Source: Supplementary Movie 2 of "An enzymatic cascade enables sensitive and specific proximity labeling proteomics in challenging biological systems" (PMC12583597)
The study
The authors develop a proximity-labelling method for proteomics of small cell compartments such as the primary cilium. It pairs the peroxidase APEX2 with a D-amino acid oxidase (DAAO), which makes hydrogen peroxide from D-amino acids inside the cell, so that none has to be added from outside.

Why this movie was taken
To look at intraflagellar transport (IFT), the movement of protein trains along the cilium, during local peroxide production. Live mouse kidney IMCD3 cells, serum-starved to form cilia, transiently express IFT38-GFP-APEX2 (an IFT train protein, seen by its GFP) and cilia-targeted DAAO. They were incubated for 30 min in 10 mM D-methionine, the DAAO substrate, without biotin tyramide, before filming. Companion movies show untreated cells (Movie 1) and cells given D-methionine plus biotin tyramide (Movie 3). One greyscale panel shows GFP fluorescence by widefield microscopy, one frame per second for 2 min, played at 20 frames per second. The printed clock (min:s) runs from 00:00 to 02:00. Scale bar 5 µm.

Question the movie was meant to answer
How does the IFT38-GFP signal in the primary cilium behave over 2 min after 30 min of DAAO activation?

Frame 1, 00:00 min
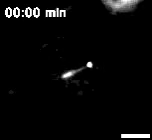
The primary cilium of this kidney cell is a single sensory antenna, built on a basal body and supported by axonemal microtubules. It makes no protein of its own, so it relies on IFT: kinesin-2 carries trains from base to tip, where they are remodelled, and dynein-2 brings them back. IFT38 (CLUAP1) belongs to the train's IFT-B complex, so its GFP tag reports where trains and their waiting pools are. Here DAAO in the cilium has had 30 min of D-methionine, which it oxidises while reducing oxygen to hydrogen peroxide. APEX2 has its oxidant but no biotin tyramide, so the film tests whether peroxide production itself disturbs train traffic.

At this moment IFT38 is concentrated at both ends of a cilium about 5 µm long: a compact round pool at one end and an elongated pool, about 2 µm long, at the other, joined by a dim, continuous shaft. Pools at base and tip are usual for IFT-B proteins. The round one is probably the base, but without a basal body marker I cannot be sure. The long pool could be trains turning around or a backlog; one frame cannot tell. In other mammalian cilia trains move at roughly half a micrometre per second, so a crossing would take about 10 s, slow enough to follow at one frame per second.

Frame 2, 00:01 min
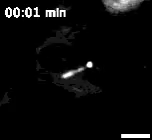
IFT38 is now concentrated in a distinct patch on the shaft, roughly 1 µm long and close to the round pool, where a second ago the shaft was dim and tapering. A faint gap separates the patch from that pool. This is what a train, or a few trains close together, would look like in transit, so IFT38 is probably still being moved along the axoneme after 30 min of peroxide production.

One step does not give the direction. The patch could have left the round pool, which would be anterograde if that is the base, or come from the inner shoulder of the long pool. Either route needs more than 1 µm in a second, fast for mammalian IFT, so dim material already on the shaft may have gathered or come into focus. Both end pools hold their place and shape. The faint haze in the cell body sits at the display threshold and is not evidence of IFT38 leaving the cilium.

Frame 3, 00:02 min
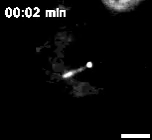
The IFT38 on the shaft has spread out rather than moved on as a unit: the patch near the round pool is dimmer and less sharply bounded, and its centre has shifted by no more than about 0.1 µm. A single train at the usual half micrometre per second would have moved several times that distance, so this weakens my earlier reading of the patch as a train in transit.

Faint IFT38 now bridges the gap to the round pool. Some of the patch may have moved toward that pool, or new material may have left it. Trains travelling in opposite directions could also overlap and then separate, blurring together in widefield. A small focus change or tilt of the cilium would dim the patch too, so I can't assign a direction yet.

Both end pools persist with little change, so IFT38 shows no sudden redistribution over this second. That does not yet tell us whether transport is normal under peroxide production.

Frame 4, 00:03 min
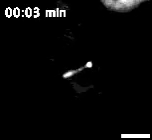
IFT38 on the shaft has become more unevenly distributed. A small patch, well under 1 µm long, now stands apart midway along the shaft, and a short shoulder has appeared where the shaft meets the round pool. The patch lies only about 0.1 µm farther from that pool than a second ago, which is within the resolution limit, so it has not measurably moved.

The material that bridged the gap a second ago may have split, with some entering the round pool and the rest staying as the patch. Alternatively, the patch is a slow or paused train while another leaves the round pool, anterograde if that pool is the base. IFT38 on the shaft is probably not frozen, but direction and speed remain open.

Both end pools keep their places and overall shapes. The cell-body haze fades too abruptly to be protein loss, and the same display threshold may sharpen the shaft.

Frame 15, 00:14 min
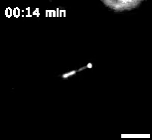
IFT38 on the shaft keeps rearranging within a second or two, while both pools stay in place. It fills the shaft almost evenly at 00:05, gathers into a compact patch by 00:07 and 00:08, then stretches back toward the round pool by 00:10, leaving a fainter streak now. This argues against a wholly static store of IFT38, although focus drift could contribute.

The patch is not clearly one moving train. It recurs within about 1.4 to 1.8 µm of the round pool, whereas a train at half a micrometre per second would have crossed the cilium in this time. Successive trains, or a slow or paused train with others passing, would fit; direction is still unresolved.

Within the long pool, IFT38 is now spread between the outer end and a firm inner edge, rather than peaking near the middle, with a dim gap beyond that edge. Trains may be redistributing there, but both pools look narrower, so sharper focus or bleaching is also possible. Normal transport remains unproven.

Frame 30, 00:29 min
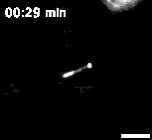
IFT38 makes a directed run along the shaft into the long pool. At 00:16 a bright patch appears about 1.2 µm from the round pool. It lies near 1.5 µm from 00:17 to 00:19, reaches about 1.9 µm by 00:20, then fills the stretch that had been a dark gap and joins the inner taper of the long pool by 00:24. Its trailing side follows in the same direction, and by 00:26 the long pool is compact again. This looks like a train, or a tight group of trains, carried away from the round pool, so it would be anterograde if that is the base. A focus shift would not move the front and then the rear of the patch in sequence.

The run averages about 0.2 µm/s, including a pause of about 2 s. Published speeds in this cell line are 0.40 to 0.45 µm/s [PMC4171540], but the untreated cell of Movie 1 shows a similar run at about 0.23 µm/s, away from the pool embedded in its cytoplasm. The modest speed is therefore not by itself a sign of peroxide damage.

A dim streak of IFT38 joins the two pools again now, while the round pool hardly changes. Motor-driven transport is still possible after 30 min of DAAO activation, though one run does not establish a normal rate.

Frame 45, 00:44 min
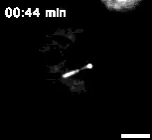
IFT38 gathers at the inner edge of the long pool and stays there, so that pool now reaches about 3 µm along the cilium instead of 2. At 00:32 to 00:35 IFT38 lies along the shaft as a streak centred about 1.5 µm from the round pool. By 00:36 the streak has parted into a small bright spot about 2.3 µm away, against the long pool, and a dimmer stretch next to the round pool, with a thin place between.

The spot forms within one second, too fast for the streak to have travelled there at the 0.2 µm/s of the run that ended at 00:24. Several overlapping trains separating, or material emerging from the long pool, would explain it better than one train arriving. The spot then barely moves for 8 s, time for a train at that speed to travel about 1.6 µm, so it is probably a paused train or a queue, or a site steadily refilled by passing trains.

The round pool now tapers toward the shaft, so IFT38 may be entering or leaving there. Pausing alone does not show that peroxide slows IFT.

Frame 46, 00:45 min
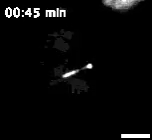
IFT38 keeps essentially the same distribution over this second. The spot against the inner edge of the long pool stays within about 0.1 µm of its previous place. A train moving like the one between 00:16 and 00:24 would have shifted by only about 0.2 µm, so one second adds little to the case for a paused train, a queue or a steadily refilled site.

The spot is a little dimmer and the long pool slightly narrower. Some IFT38 may have left the spot, but none appears as a new patch on the shaft, and a difference this small could be focus or frame-to-frame flicker. The round pool still tapers into a thin shaft, so that end has neither visibly released nor taken up a train. A one-second pause is compatible with ongoing IFT and says nothing specific about peroxide.

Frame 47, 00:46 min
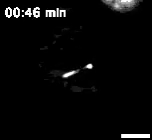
IFT38 thins out along the shaft and in the spot beside the long pool together. A second ago a thin taper ran from the round pool almost to the spot; now it is shorter, giving the pool a teardrop shape, and the shaft is nearly empty about 1.5 µm away. The shoulder of the round pool gains no visible IFT38 as the shaft clears, so there is no sign that the lost material went into that pool.

The spot has faded by about a third but has shifted by only about 0.1 µm, so it may be losing IFT38 without moving as a unit. The inner part of the long pool is slightly dimmer too. Because several regions dim at once, and the display clips the faintest signal, a small change in focus or overall brightness is as likely as trains departing. Both pools hold their places. This second gives little support for directed exchange and no evidence of normal IFT.

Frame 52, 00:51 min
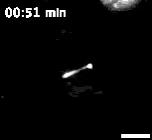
IFT38 refills the shaft over these 5 s, and the spot held beside the long pool since about 00:36 loses its identity. By 00:48 that spot has merged into an evenly filled extension of the long pool, while the shaft beyond it stays nearly empty. The shoulder of the round pool then lengthens, its outer edge advancing from about 0.8 to 1.5 µm between 00:47 and 00:51, and by 00:51 a continuous streak joins the two pools, with the long pool's edge softened into a taper.

The hold was therefore temporary, which fits a paused train or queue better than a permanent block. The shoulder spreads at about 0.2 µm/s, close to the run between 00:16 and 00:24, so IFT38 is probably leaving the round pool, anterograde if that is the base. This front is far fainter than that run, however, and no discrete patch can be followed. The long pool's taper also lengthens inward, so some IFT38 may be returning from there, or trains may be crossing. Exchange during peroxide production remains likely.

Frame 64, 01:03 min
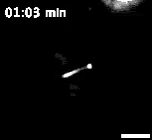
IFT38 keeps reloading the inner part of the long pool while the shaft beside the round pool thins. The dense part of that pool lengthens toward the round pool until about 00:56 to 00:58, then draws back slightly. Its inner end tapers along the shaft now, still occupying about 3 µm of the cilium. The streak leaving the round pool has faded to a thin thread, and the teardrop has become nearly circular.

The material on the shaft has probably joined one or both pools, with few trains now leaving the round one. Net movement into the long pool would be anterograde if the round pool is the base, but no patch can be followed across. The cilium keeps the same apparent thickness, so a large focus change is unlikely, although a small one could still dim the thin shaft.

At 00:51 I said the hold was temporary; the recurring edge instead favours a queue or site that trains repeatedly refill. IFT38 still appears to exchange with the shaft, without evidence of a complete transport block.

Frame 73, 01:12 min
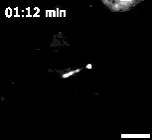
IFT38 has gathered again into a small spot at the inner end of the long pool, about 2.2 µm from the round one, almost exactly where the spot sat from about 00:36 to 00:45. The inner edge firms by 01:04 and stays put through 01:08, with only a thin thread on the shaft. It thickens at 01:09 and forms a bead by 01:10, which a dimmer neck now separates from the rest of the pool.

Its return to the same place strengthens the case for a preferred stopping or queueing site, perhaps an axonemal irregularity where trains pause. No patch crosses the shaft beforehand, so IFT38 may have come from the long pool or as small trains too dim to see. The cilium's apparent thickness does not change as the bead and neck appear, so better focus is an unlikely cause.

Shaft beside the round pool is now nearly empty, as at 00:46, and that pool has a short shoulder. IFT38 still seems to be redistributing locally, without another directed run like the one between 00:16 and 00:24.

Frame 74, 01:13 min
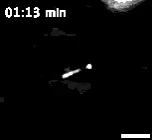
IFT38 in the bead at the inner end of the long pool has evened out into a continuous extension. The dim neck that separated the two a second ago is filled, and the bead no longer stands out. The inner edge has not measurably moved, so this looks like local spreading or filling, not a train leaving for the round pool. The spot seen from about 00:36 lost its identity in much the same way by 00:48, which fits a site where trains pause and then merge with others, though the bead could equally have been topped up from the long pool.

The bead is as bright as before and the cilium no wider, so the neck has filled and not simply blurred with the bead, though one second of change remains tentative. The shaft beside the round pool stays nearly empty and that pool is essentially unchanged, so no exchange between the two ends is visible over this second.

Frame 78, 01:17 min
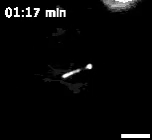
IFT38 reappears on the shaft beside the round pool, rejoining the two pools through a thin bridge while the long pool's extension holds its length. The nearly empty stretch at 01:13 carries a faint thread by 01:14, and by 01:16 the long pool's inner end tapers into it. Now the thread is slightly fainter, and that inner end is again faintly bead-like, about 2 µm from the round pool, where the earlier spots sat.

The round pool keeps a short shoulder, so small trains may be leaving it to feed the stopping site, anterograde if that is the base. IFT38 seeping back from the long pool would fill the gap too, and no patch can be followed either way. The bead's return to its place modestly supports a recurrent pause or queue site, although the bridge is dim enough for focus or display threshold to contribute. Low-level exchange remains plausible during peroxide production; speed and direction are still unmeasured.

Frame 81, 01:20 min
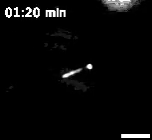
IFT38 shifts only slightly along the shaft between the two pools. The long pool's inner end tapers about 0.2 µm closer to the round pool than at 01:17, and the round pool has become nearly circular as its shoulder shrank. At 01:18 the bead, thread and shoulder were all still present; by 01:19 the taper had lengthened and the shoulder had shrunk, leaving only a very faint link now. The bead about 2.1 µm from the round pool is dimmer but keeps its place.

One explanation is that material from the shoulder left the round pool and met the inner end of the extension, which would be anterograde if that pool is the base. Alternatively, some IFT38 held at the bead site spread back toward the round pool while the shoulder was absorbed into it. A blended front moving this little is not a train speed, and the change is close to frame-to-frame variation. The bead's staying in place again fits a paused train or a refilled site. Exchange during peroxide production remains likely, its direction unresolved here.

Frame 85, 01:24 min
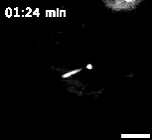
IFT38 holds its arrangement over these 4 s. The long pool's inner end still tapers to about 1.3 to 1.5 µm from the round pool, with its edge shifting by no more than about 0.1 to 0.2 µm, while a train at the 0.2 µm/s of the earlier run would cover about 0.8 µm. Within that extension the bead is clear again at 01:21 to 01:22, about 2.2 µm from the round pool, where beads formed before; the extension then becomes smoother. Trains may be shuffling or overlapping there, though the differences are close to focus flicker.

A steady outline could mean stalled trains, or balanced traffic whose trains blur together in widefield. The short gap beside the round pool stays almost dark and that pool keeps only a small shoulder, so any exchange is below what the display shows. The extension reaches past the place where beads formed repeatedly, so that site is not a fixed boundary, as my queue reading might have suggested. No effect of peroxide on IFT can be inferred here.

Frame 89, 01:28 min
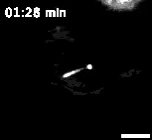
IFT38 is still being rearranged within the long pool's extension, with no visible transfer of a train between the two ends. At 01:25 a faint neck about 3.2 µm from the round pool divides the extension from the outer pool, leaving a bead at about 2.9 µm. By 01:26 the neck has mostly filled, and by now the innermost micrometre or so has thinned into a finer taper. Its tip lies only about 0.2 µm nearer the round pool, within the frame-to-frame variation.

The brief bead is probably a few trains separating and then overlapping again. It lies well beyond the site near 2.2 µm where earlier beads formed, close to the original inner edge of the dense outer pool, so it is probably not the same stopping site. The thinning could mean IFT38 has moved outward into the long pool, or spread as a few sparse trains toward the round one; slight focus drift could mimic either. The round pool keeps its place and small shoulder, so both reservoirs persist during peroxide production. That fits balanced exchange, but largely paused trains would look similar, and normal IFT remains unproven.

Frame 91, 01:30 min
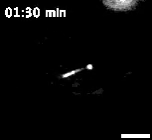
IFT38 is separating again into two levels along the long pool: a dense outer part about 2.3 µm long, and a dimmer extension toward the round pool. The taper of 01:28 gains a step by 01:29, about 2.7 µm from the round pool, and the step is still there now. That brings the dense part closer to its length at the start of filming, though it is still about 0.5 µm longer, so the extension built since about 00:36 looks like a looser, variable population of trains added to a more stable reservoir.

Some IFT38 has probably moved outward into the reservoir, anterograde if the round pool is the base, although trains bunching at its inner edge would look similar. The innermost part of the extension thins to a thread, but its tip barely shifts, and no patch crosses the shaft. The cilium's apparent thickness is constant over these seconds, so the step is unlikely to come from sharper focus. Local rearrangement continues during peroxide production, without a directed run.

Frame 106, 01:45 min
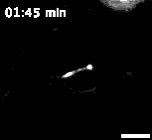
IFT38 has spread out of the long pool's extension into a thin, continuous trail joining both pools, so the cilium again resembles its state at the start of filming. At 01:32 the extension is still thick and ends short of the round pool. By 01:35 it tapers the whole way across; it becomes uneven around 01:38 to 01:40, then fairly even at 01:42. Now the shaft is thinner and faintly beaded, with one small bead about 1.8 µm from the round pool, while the dense outer pool keeps about 2 µm.

This supports a stable reservoir plus a looser, mobile population, and argues against a permanent jam. Trains may be returning from the extension toward the round pool, retrograde if that is the base, or new ones may be leaving it while the extension drains outward; no bead can be followed across. Small focus changes could alter the thin shaft's brightness. The round pool stays nearly constant, consistent with roughly balanced exchange during peroxide production, at unmeasured speed.

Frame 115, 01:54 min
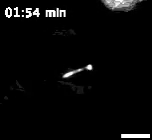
IFT38 builds up at one place on the shaft, and the stretch between there and the long pool then fills in. The small bead of 01:45 brightens into a patch by 01:46, with a dim gap before the long pool, and is compact at 01:48. By 01:50 that gap has filled, so the bead becomes the inner tip of an extension about 3 µm long, while the shaft beside the round pool is almost empty. A thin link has returned there now.

The bead stays about 1.7 to 1.8 µm from the round pool for 9 s, time for a train at the 0.2 µm/s of the earlier run to travel nearly 2 µm and reach the long pool. It is probably a paused train or a repeatedly refilled site. Earlier beads sat slightly farther out, so pausing seems to occur within a zone, not at one fixed spot.

Trains from the round pool could have fed the bead (anterograde if that is the base), or IFT38 could have come back from the long pool. Exchange during peroxide production remains likely, but focus may affect the dim link and no train is seen to cross in this interval.

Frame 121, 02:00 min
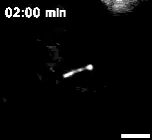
IFT38 stays concentrated at the same bead, about 1.7 to 1.9 µm from the round pool, while the stretch of shaft between them empties and refills. The link seen at 01:54 is almost gone at 01:57, returns by 01:58 and is now continuous, while a shallow neck partly separates the bead from the dense outer pool. The bead has stayed near this place for about 15 s, in which a train at 0.2 µm/s would travel about 3 µm, so a paused train or a repeatedly refilled site remains the best reading. Trains leaving either pool could restore the link. The cilium does not widen as the link comes and goes, so a large focus change is unlikely.

Over the 2 min, both pools persist, IFT38 on the shaft keeps rearranging, and one patch between 00:16 and 00:24 ran from near the round pool into the long pool. Thirty minutes of DAAO activation has therefore not frozen or emptied the IFT system. That run was about as fast as one in the untreated cell of Movie 1, but two runs cannot show that speed, frequency and return traffic are normal; that needs kymographs from many cilia, and a marker for the base.

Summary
The primary cilium depends on IFT trains, which kinesin-2 is known to carry from base to tip and dynein-2 to return. IFT38-GFP reports the trains and their waiting pools, here after 30 min in which DAAO could make peroxide from D-methionine. Throughout the movie IFT38 forms a compact round pool at one end of a cilium about 5 µm long and an elongated dense pool at the other, while the amount between them varies. The clearest event is a directed run: from 00:16 to about 00:24 a patch of IFT38 moves from 1.2 µm outside the round pool into the long pool at about 0.2 µm/s, its trailing side following by 00:26. From about 00:36 IFT38 collects against the long pool, extending it to about 3 µm, and beads appear 2.1 to 2.3 µm from the round pool around 00:36 to 00:45 and again, on and off, from 01:08 to 01:22. By 01:24 the extension tapers to about 1.4 µm from the round pool. At 01:30 a dense outer part separates from a dimmer extension, which thins into a trail by 01:45. A bead then persists about 1.7 to 1.9 µm from the round pool until 02:00. Trains probably move, pause, merge and exchange with the pools.

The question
The movie answers partly. After DAAO activation, IFT38 stays in the cilium, keeps both end pools for 2 min, changes its distribution along the shaft within seconds and makes at least one directed run. The frames from 00:16 to 00:26 show the run, and those at 00:29, 01:03, 01:24 and 02:00 show different shaft arrangements between persistent pools, so the system is neither frozen nor emptied. The untreated cell of Movie 1 shows one comparably clear run, at about 0.23 µm/s, so nothing here suggests that peroxide slows trains, even though both are slower than the 0.40 to 0.45 µm/s published for this cell line [PMC4171540]. The movie does not prove normal IFT: one run gives no frequency, no return run stands out, the base is unmarked, and focus or brightness changes may add to the smaller rearrangements. It shows one cilium without a peroxide readout, so a subtle effect of peroxide needs kymographs of many cilia.

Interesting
IFT38 repeatedly forms beads about 1.7 to 2.3 µm from the round pool that stay put for 8 to 15 s. Trains may pause or queue there, perhaps where axonemal microtubules end or are irregular. I am moderately sure of the recurrence, but not of the cause. Faster imaging, bleaching of the bead and electron tomography of the axoneme would test it.

The dense outer part of the long pool persists while its extension comes and goes, suggesting a stable reservoir plus a looser population. Confidence is moderate, because a bright, saturated pool can hide turnover. Bleaching or photoactivating each part separately would measure exchange.

Which end is the base is unsettled. The directed run leaves the round pool, as the run in the untreated cell leaves the pool embedded in its cytoplasm, which favours the round pool as base. Yet the round end drifts sideways by nearly 0.5 µm over the movie while the far end stays put, and a free tip should move more than an anchored base. Confidence is low either way, as retrograde runs and cell movement are possible. A basal body marker such as gamma-tubulin would settle it.

